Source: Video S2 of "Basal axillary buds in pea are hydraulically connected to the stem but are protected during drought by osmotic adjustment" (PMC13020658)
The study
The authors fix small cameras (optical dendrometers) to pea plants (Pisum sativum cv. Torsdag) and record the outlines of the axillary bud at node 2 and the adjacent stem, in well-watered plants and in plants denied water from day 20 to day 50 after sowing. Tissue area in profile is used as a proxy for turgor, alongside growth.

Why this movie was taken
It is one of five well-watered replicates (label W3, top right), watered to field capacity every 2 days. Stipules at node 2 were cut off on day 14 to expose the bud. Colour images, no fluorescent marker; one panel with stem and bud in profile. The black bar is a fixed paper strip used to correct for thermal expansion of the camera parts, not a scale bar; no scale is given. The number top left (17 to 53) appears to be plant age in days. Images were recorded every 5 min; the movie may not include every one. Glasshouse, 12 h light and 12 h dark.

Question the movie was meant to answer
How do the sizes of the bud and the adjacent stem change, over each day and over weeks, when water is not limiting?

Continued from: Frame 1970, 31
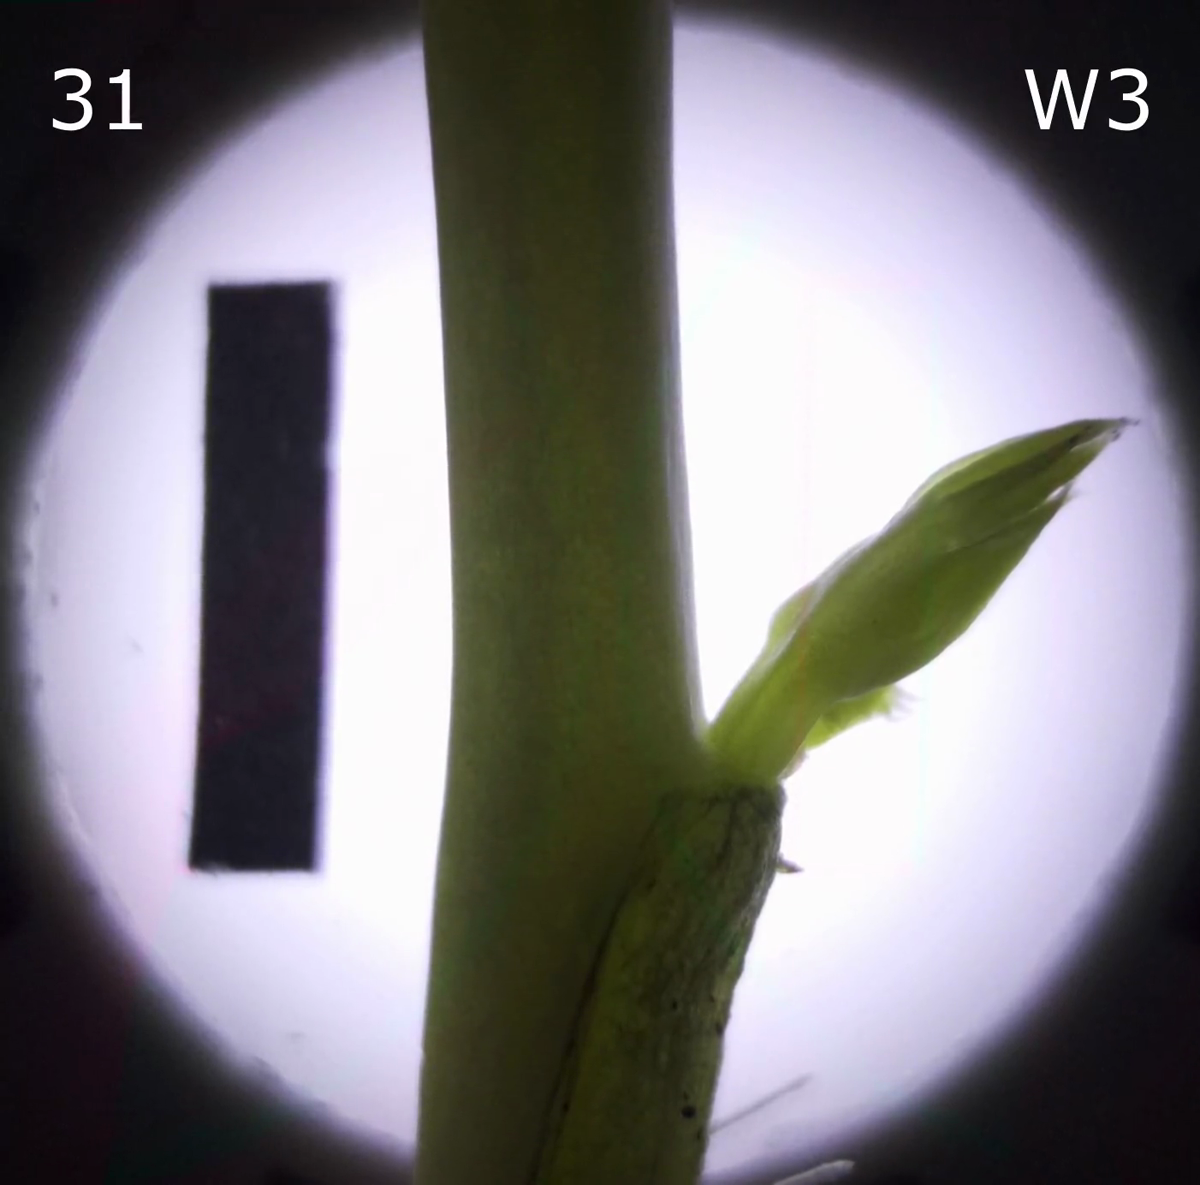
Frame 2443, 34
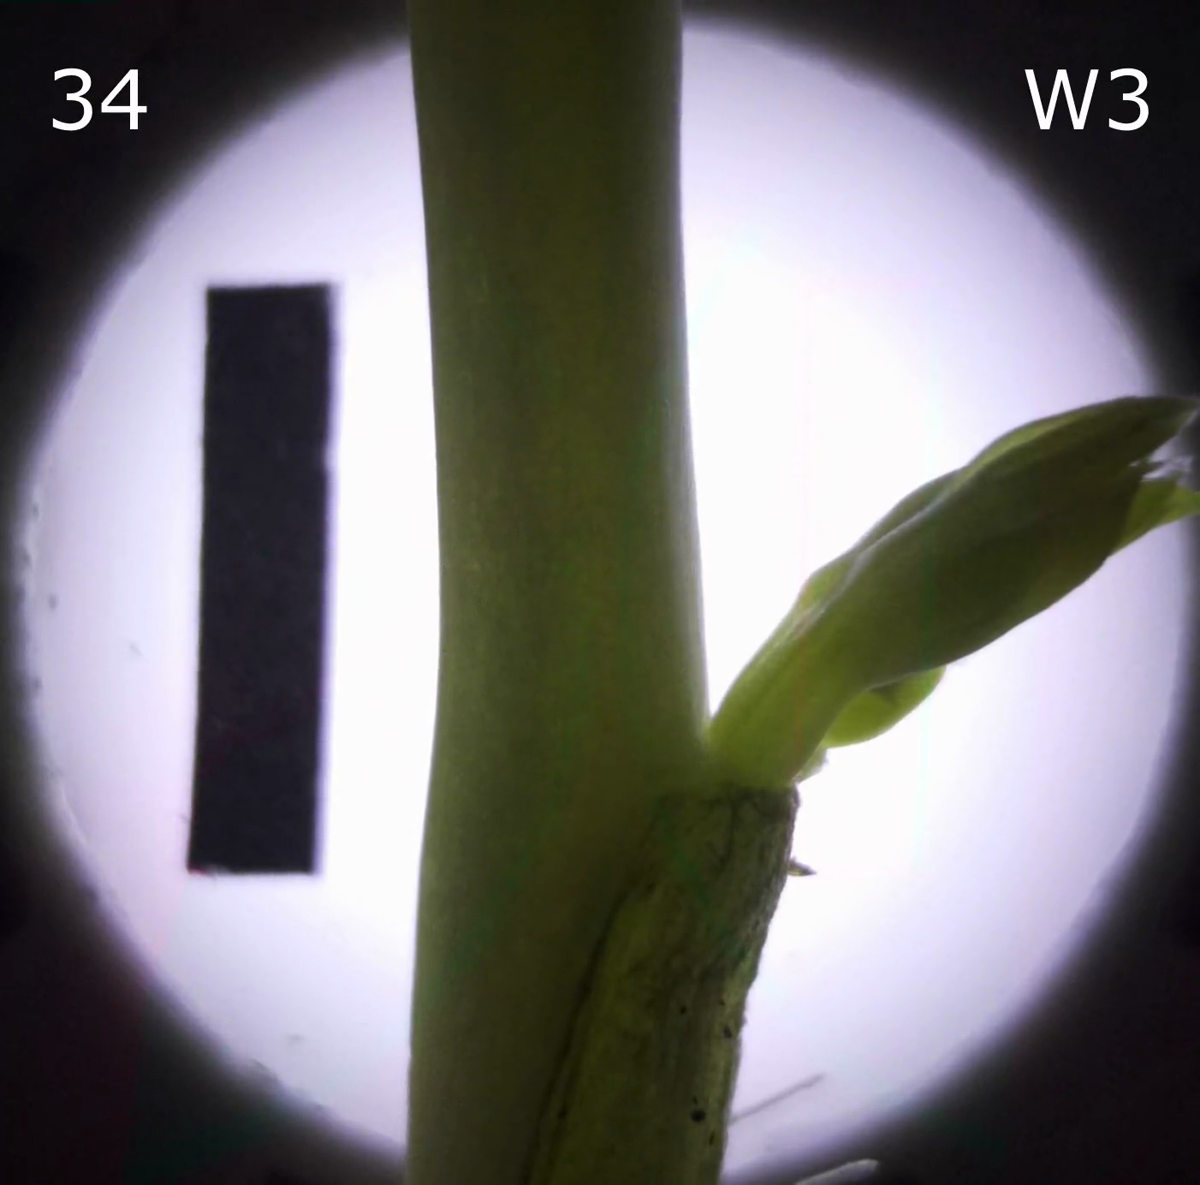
The bud is still expanding and beginning to open, which makes full outgrowth more likely. It changes little through day 31, starts to gain that night, broadens markedly during day 32, gains more slowly during the light on day 33, then lengthens and broadens again from that night through day 34. It is at least 10% longer than on day 31, a minimum because its tip now reaches the edge of the field, so profile area will soon undercount it. One leaf tip separates clearly from the main cluster, and a small rounded leaf-like structure at the bud base enlarges and smooths, so several organs are probably unfolding together. Still, no distinct internode shows. The bud also blocks more light, as expected of thickening, greening tissue.

The stem widens by roughly 7–8% against a strip that keeps its size over the same days, making radial growth the leading explanation over hydration alone. Bud and stem enlarging together suggests that water and sugars suffice for both. Fine beads cover the stem in mid-morning on days 32, 33 and 34 and are gone within a few hours. They come as the daily warming begins, so they are probably dew condensing on a cool stem, not growth.

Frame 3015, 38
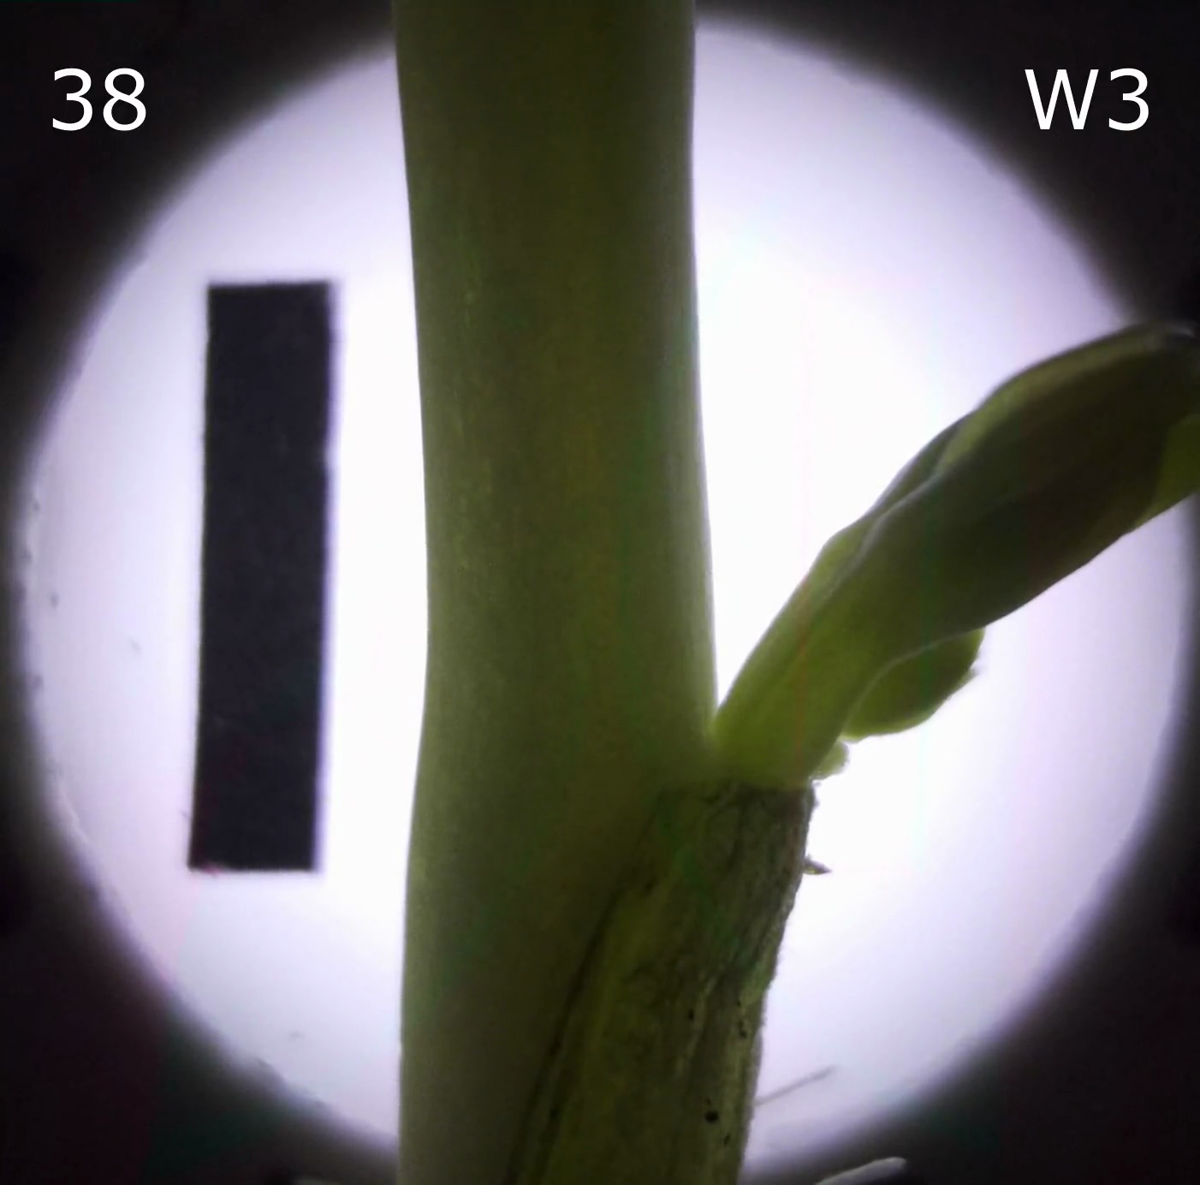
The bud is still growing, now strengthening its base as well as expanding its leaves. The fastest change comes from the end of day 34 to midway through day 36, when the leaf cluster broadens and rises toward the main stem, reversing its earlier outward tilt. Uneven growth across the base, perhaps gravity-guided, could lift it. Visible growth then slows through days 37 and 38, but the tip lies outside the field, so the total gain cannot be measured.

The pale, stalk-like base thickens by about a tenth and also seems to lengthen, which may be early internode elongation hidden by wrapped leaves. The small leaf-like organ beneath it unfolds, enlarges and darkens, consistent with leaf tissue that is expanding and greening.

The stem gains about another 10% in width, slowing by day 38, against a strip that shows only its small daily cycle. This lasting gain strengthens the case for radial growth and fits ample water. Beads form on the stem each morning from day 35 to 38 and clear within hours, so they are a daily wetting of the surface, probably dew, not tissue swelling.

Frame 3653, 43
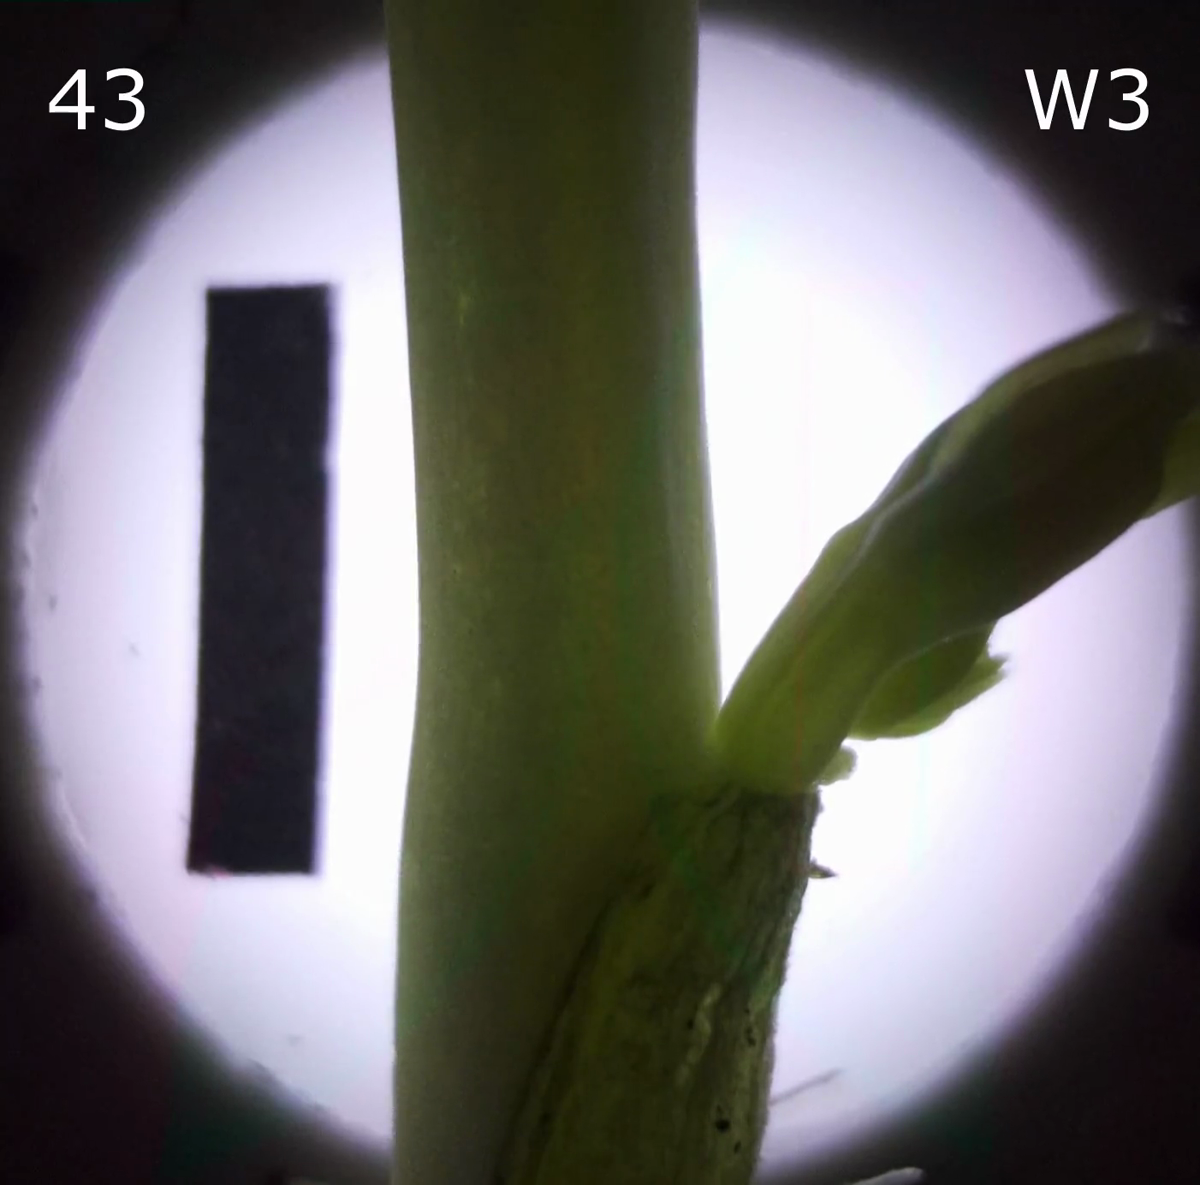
The bud is slowing markedly while the main stem keeps thickening, so the fast growth of days 28 to 35 has given way to modest expansion. The pale base lengthens by only a few percent over five days, which weakens the earlier suggestion that an internode was elongating there. The wrapped leaves broaden slightly and darken, although growth beyond the field cannot be excluded.

The small leaf-like organ at the bud base is the exception: it lengthens by perhaps 10–15%, mostly by day 41, and its tip opens into small teeth. It may be a scale leaf of the new lateral shoot, since pea's lowest leaves are often small and toothed.

The stem gains about 4–6% in width against an unchanged strip, roughly half its previous gain. Both tissues stay smooth and full, so falling turgor is an unlikely cause; maturing, stiffening walls or sugar demand elsewhere in the plant are plausible guesses.

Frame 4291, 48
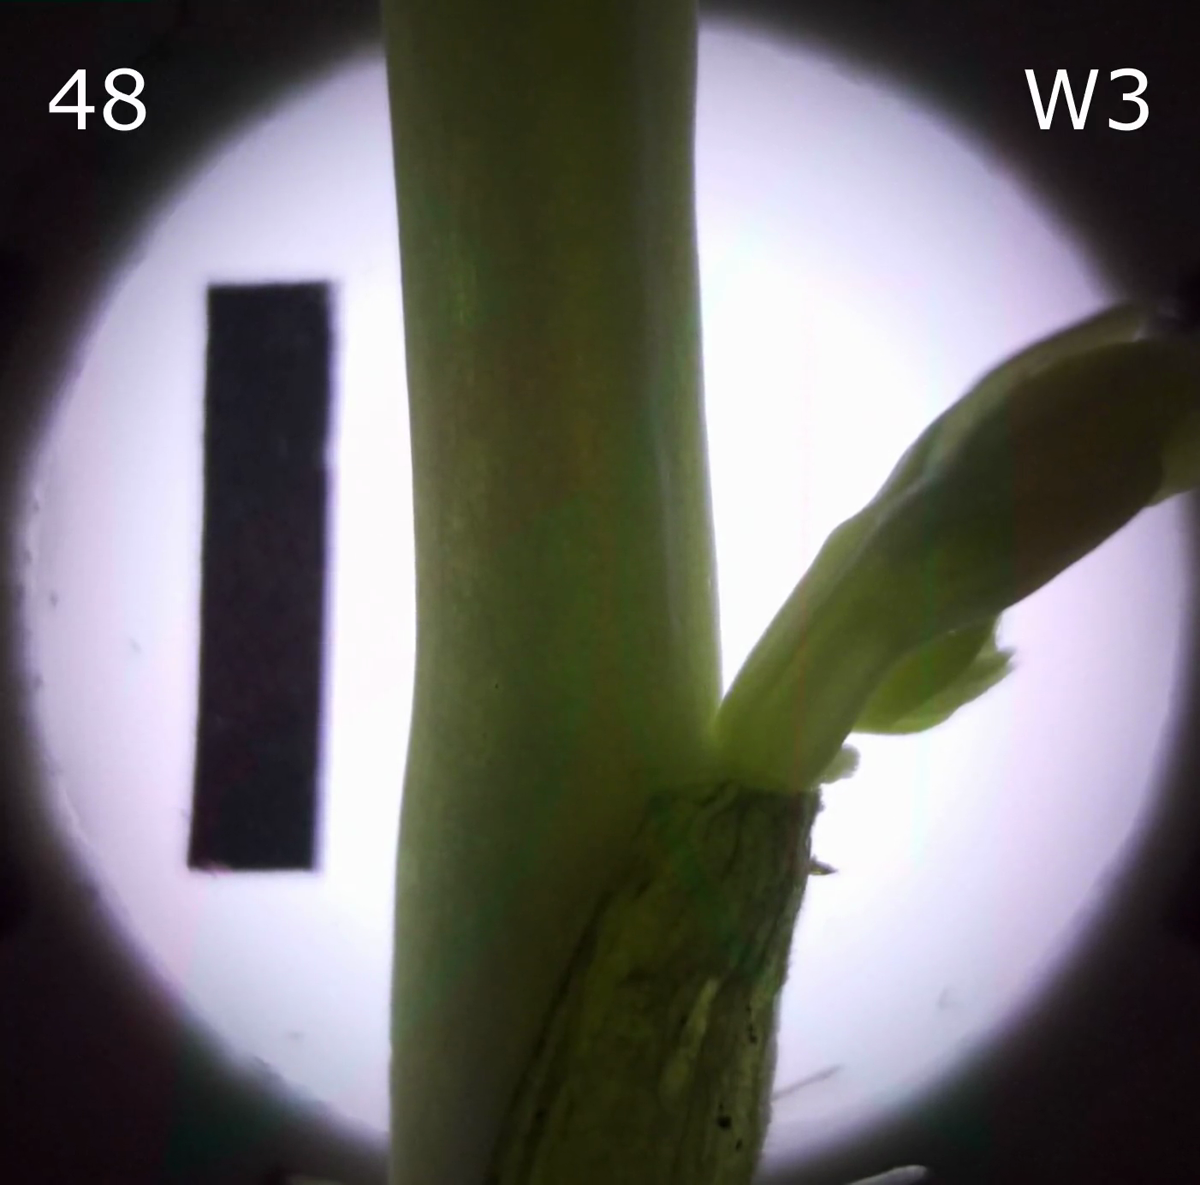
The visible bud has almost stopped growing and the main stem's thickening has slowed sharply, so reversible water movement now shows more clearly than growth. Each day the outer leaves sink and thin in the afternoon, then recover by night. The thinning is about 3% on days 45 and 47 but only 1–2% on days 44 and 46. The stem dips with them, by about half a percent as seen or just over 1% if scaled to the reference strip, and refills by the following night. A dip this brief points to transpiration drawing water from leaf and stem cells faster than roots replace it. The two-day rhythm fits watering every second day, with the deeper dip on the drier day, but alternating weather could do the same.

Comparing night with night, the stem widens by only about 1% over five days, against 4–6% over the previous five. The bud's pale base and wrapped leaves gain at most a few percent in thickness, and the toothed, scale-like leaf barely extends. The base still shows no clear internode. Growth could continue beyond the field, so this is not proof that the whole bud has stopped.

Full recovery each night argues against lasting water shortage as the reason growth slows. More likely, walls have stiffened as cells matured, or sugars are going to stronger sinks such as flowers and pods, which pea often carries by this age; none are in view.

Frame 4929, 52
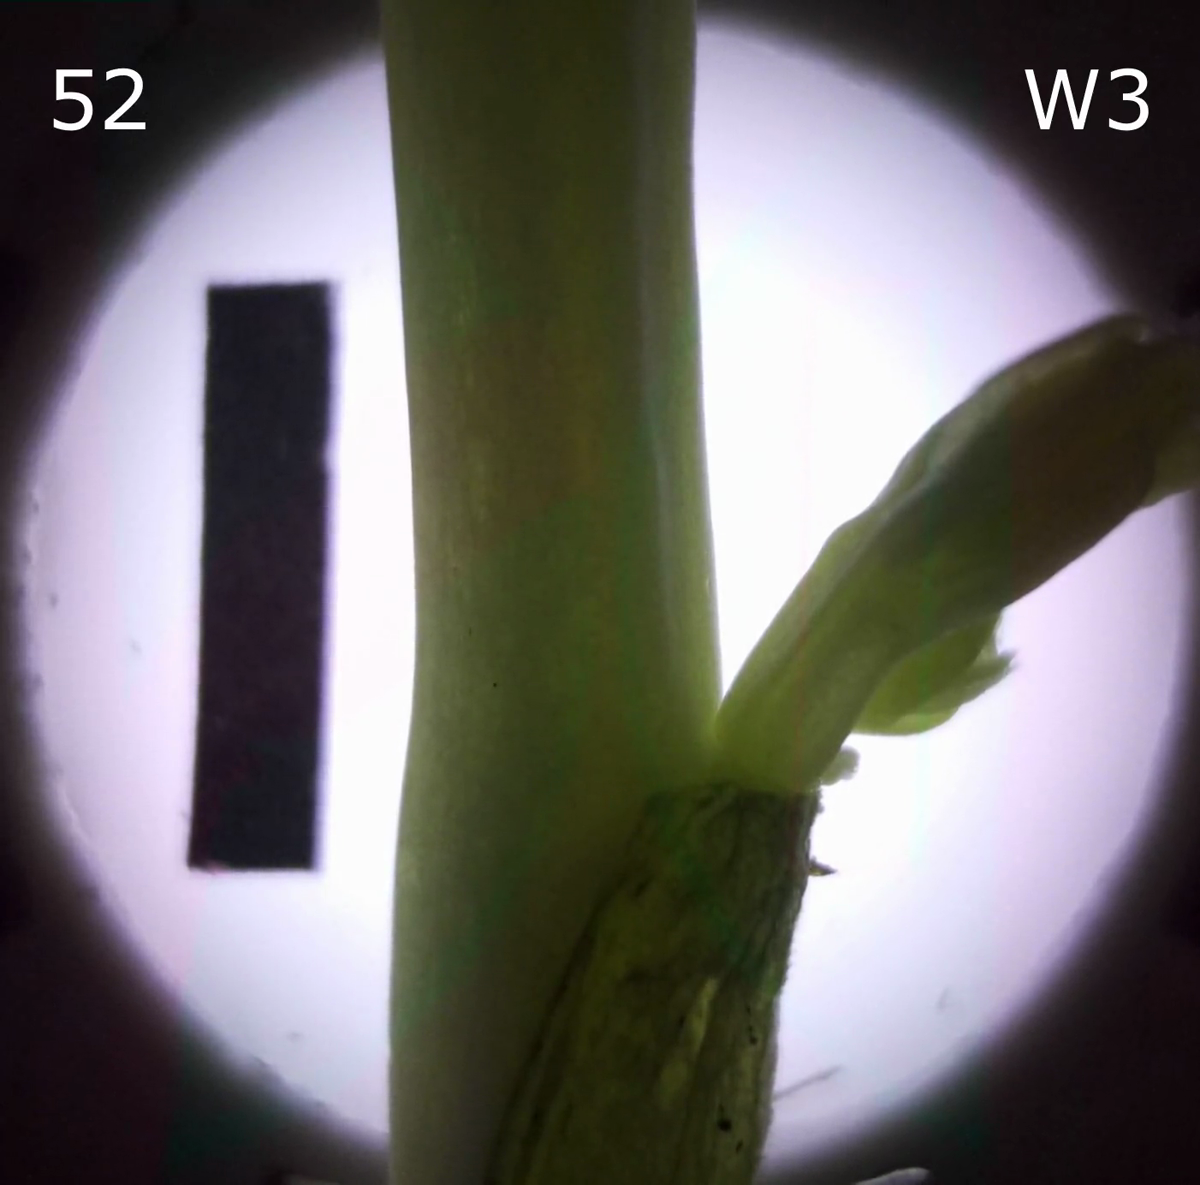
Both tissues have reached a plateau, so what remains is mainly daily water exchange. Over four days the stem's night-time width stays within about 1%, the bud's base stops enlarging, and the toothed, scale-like leaf holds its size. This supports the earlier view that organs at this node are near final size, probably because their walls have matured and stiffened. The stem shows no lasting loss of the width it gained, as expected if that gain was growth rather than stored water.

The outer leaves still sink and thin each afternoon and recover by night. The thinning is about 3% on day 49 and 2% on day 51, against 1–2% on days 50 and 52, so the two-day rhythm continues more weakly. Recovery is not quite complete: the wrapped leaves at night are about 4% thinner by day 52 than on day 48, because their upper edge settles a little lower. They may be holding slightly less water or beginning to age, but a slight turn or refolding would look the same. The firm base and steady stem argue against a general water shortage.

